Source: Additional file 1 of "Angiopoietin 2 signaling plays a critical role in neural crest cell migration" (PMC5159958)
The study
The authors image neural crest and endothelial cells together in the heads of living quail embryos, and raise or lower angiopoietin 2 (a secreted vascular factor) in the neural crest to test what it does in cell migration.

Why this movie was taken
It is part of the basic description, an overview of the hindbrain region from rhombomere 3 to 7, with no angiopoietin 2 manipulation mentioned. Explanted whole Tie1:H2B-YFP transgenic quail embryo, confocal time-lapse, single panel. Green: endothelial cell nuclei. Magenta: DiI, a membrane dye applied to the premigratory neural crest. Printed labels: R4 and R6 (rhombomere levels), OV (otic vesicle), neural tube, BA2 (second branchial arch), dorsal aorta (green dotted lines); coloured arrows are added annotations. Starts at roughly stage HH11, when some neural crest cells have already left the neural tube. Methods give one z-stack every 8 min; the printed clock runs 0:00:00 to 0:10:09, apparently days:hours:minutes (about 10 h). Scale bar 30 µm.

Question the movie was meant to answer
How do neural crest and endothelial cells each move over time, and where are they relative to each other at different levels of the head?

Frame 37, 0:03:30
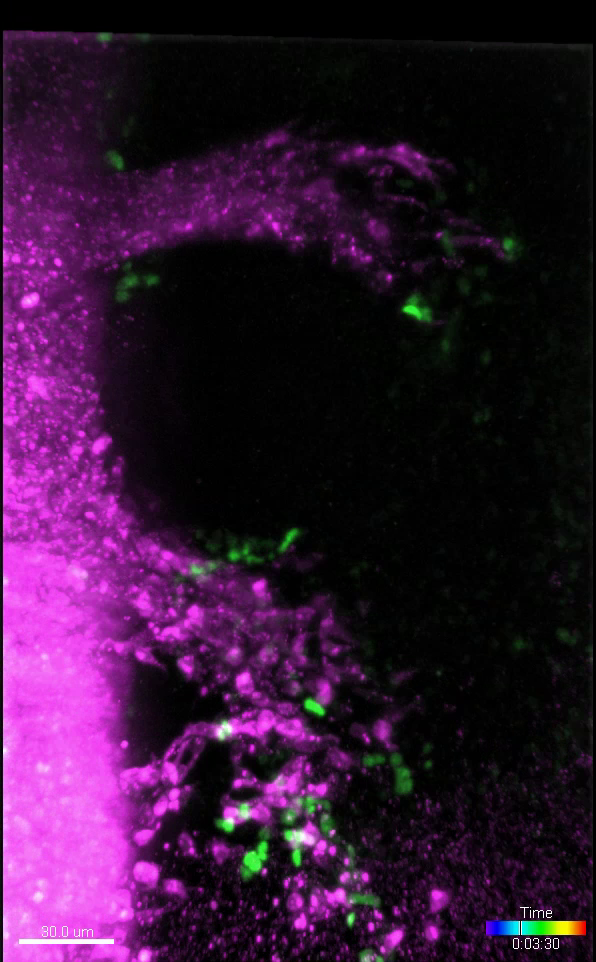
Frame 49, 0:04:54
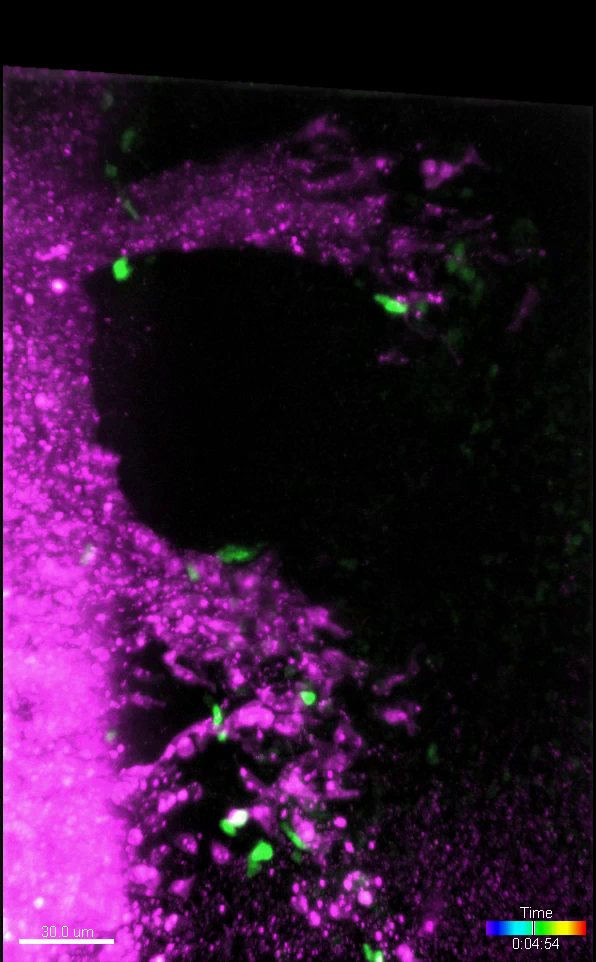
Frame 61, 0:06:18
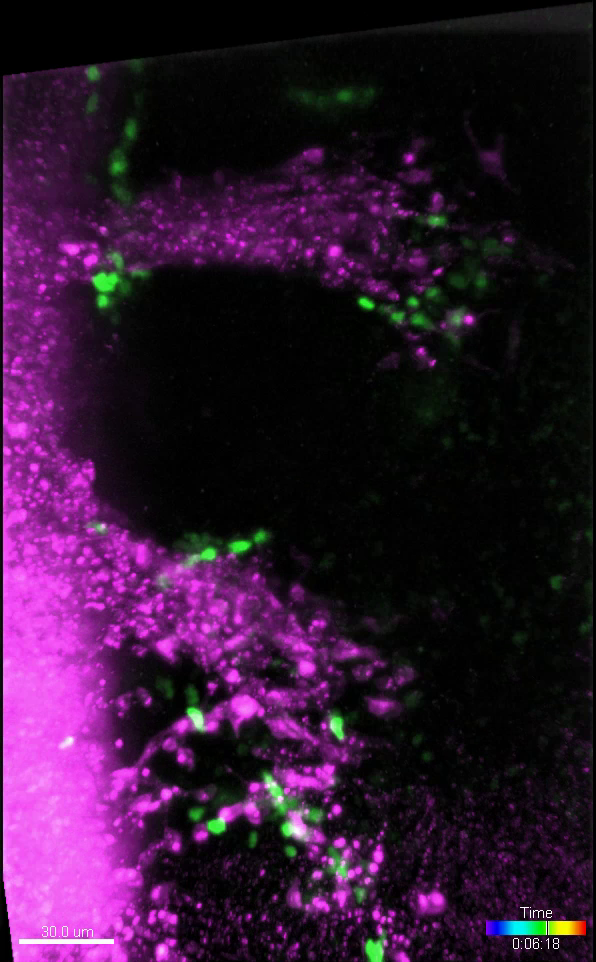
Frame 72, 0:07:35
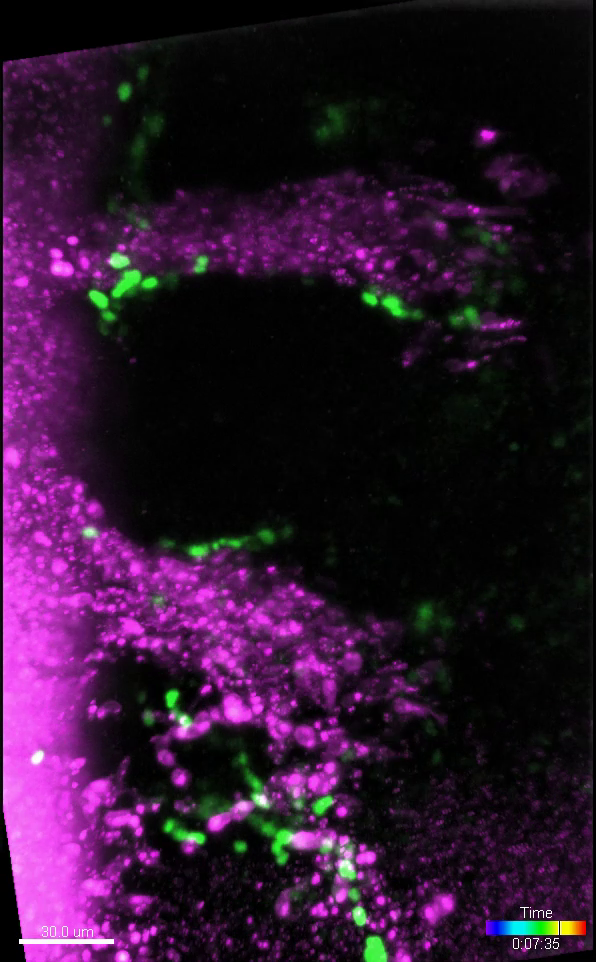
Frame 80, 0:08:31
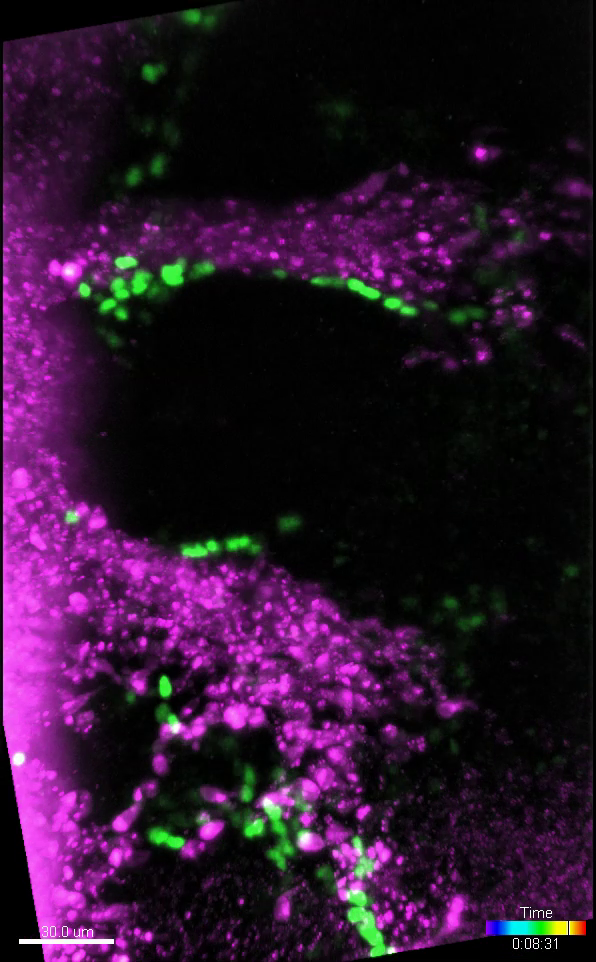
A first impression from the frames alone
A solitary Tie1:H2B-YFP nucleus crosses the tube margin and moves toward the midline. Seen: a faint nucleus lies at or just outside the tube margin by about frames 42-50. By frame 53 it is a bright spot within the tube outline, and until frame 80 it shifts steadily medially, by roughly 25 µm in the panel. The tube margin shifts the same way, so net movement relative to the margin is perhaps 10 µm. It is gone by frame 83. The notes do not mention it. Background knowledge: vessels normally invade the avian hindbrain later than these stages, so true entry would be early. Inference: the cell more likely crawls over the dorsal surface or under the tube, or it is a Tie1-positive blood-lineage cell. Its white look may only be YFP projected over saturated DiI.

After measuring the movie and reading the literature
Vessel cell seen over the neural tube edge
In one movie, one genuine vessel-lineage nucleus slips across the projected edge of the quail hindbrain in about an hour and a half and then mostly keeps pace with that edge; its depth is unknown, but the ordinary reading is a cell climbing the outside of the neural tube, as vessel cells are already known to do.

The question is whether an endothelial nucleus really crosses the edge of the hindbrain toward the midline, and whether that could be early vessel entry. The deciding test, its depth relative to the tube wall, cannot be run: this movie is a single projected view. Everything below concerns one nucleus in one embryo.

The nucleus is real. It emerges faintly in the dark gap caudal to r6 by about frames 36-41. At frames 42-48 it raises green by 43-80 grey levels without raising red, the opposite of DiI specks. Its later white look is green added to nearly saturated magenta.

Against the tube margin it goes from 11 px outside to 36 px inside between frames 42 and 56, about 98 minutes, then holds that offset to frame 80. Some measurements weaken this. About 13 px coincides with a one-frame margin jump. Nearby tube texture followed by optical flow leaves only about 16 px of crossing for frames 44-56, and DiI patches scatter widely. For frames 60-80 the nucleus and margin move together (-54 and -55 px), yet DiI patches move only -33 to -43 px, so slow further motion is possible. The nucleus is not seen to disappear; the tilted field edge cuts it off. Nor is it alone: a second nucleus follows the r6 margin, though a second crossing was not measurable.

The likeliest biology is ordinary. Cells of the forming perineural plexus climb the outer wall of the neural tube. The source paper says so, and its Fig. 1a sections, at r4, show endothelial fronts rising along that wall. Seen from above, a cell rounding the tube's shoulder would seem to enter. The nucleus brightens as it goes, but its scaled sharpness is flat and its area grows, so brightening is not firm evidence of dorsal climbing. Route, depth and cell type are inferred.

A blood-lineage cell remains possible, since Tie1-YFP marks some blood-borne cells. A path beneath the tube is also possible. True ingression is least likely of these: in avian trunk it is reported by E4, after a plexus envelops the tube.

Repetition is weak. One of five other movies shows nuclei over the tube, and that one is Ang2-depleted and younger; none of the other four shows a clear crossing, and only two of them view the tube well enough. MOESM6 was not viewed.

Verdict: a genuine but single, truncated example of probably known behaviour; low interest. Original z-stacks would settle it.

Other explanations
1. Tie1-positive blood-lineage or macrophage-like cell on the tube, about 15%. For: isolated; Tie1-YFP blood-borne cells exist, 30.9% in one HH14 embryo (PMC3667859). Against: that paper says its adhesive hemoglobin-negative Tie1-YFP cells were not leukocytes or macrophages; donor cells from blood showed modest motility. No marker here.
2. Angioblast passing beneath the tube, about 10%. For: projection permits it; sharpness is flat. Against: it becomes brighter over dense DiI tissue, where a deeper cell should dim (inference).
3. True early entry into the neuroepithelium, about 6%. For: not excluded by a projection. Against: in avian trunk, ingression is reported by E4 from an already enveloping plexus (PMC4293145; trunk, not hindbrain); Fig. 1a shows no vessels inside the tube wall to St15 at r4.
4. DiI bleed-through or debris, about 1%. Red is not raised while green is.
5. Shared drift or alignment shift only, about 3% as the whole account. Against: 47 px offset change, 34 px without the margin jump. For: about 16 px remains against nearby flow points in frames 44-56. For frames 57-80 drift explains most of the panel motion.

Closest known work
Nearest: PMC5159958 (source; opened): same reporter line and stages, endothelial fronts climbing the outer tube wall in fixed r4 sections. Left as new: one live track of one nucleus crossing the projected margin caudal to r6, with unknown depth.
PMC4293145 (opened, passages): perineural plexus envelops the avian neural tube before ingression seen by E4; trunk and later.
PMC3667859 (opened, passages): Tie1-YFP quail circulating endothelial cells and erythroblast-lineage cells; same reporter, supports the blood-lineage rival; no perineural crawling in the passages read.
PMC2939056 (not opened; listing): vascular morphogenesis in transgenic quail.
PMC4678116 (not opened; listing): review of CNS vascularisation from a perineural plexus, mouse models.

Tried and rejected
- Back-tracking before frame 42 and at frame 44 jumped to a DiI speck; those values served only as a magenta control.
- Tracking after frame 81 jumped to tube texture.
- Tube flow and patch correlation disagreed with each other and with the margin; I use the margin as main reference but report the smaller crossing they imply.
- Phase correlation failed to run.
- Automatic margin for the second nucleus was erratic, so it is not counted as a crossing.
- Sharpness as a depth proxy was flat and uninformative.
- No true depth measurement was possible.

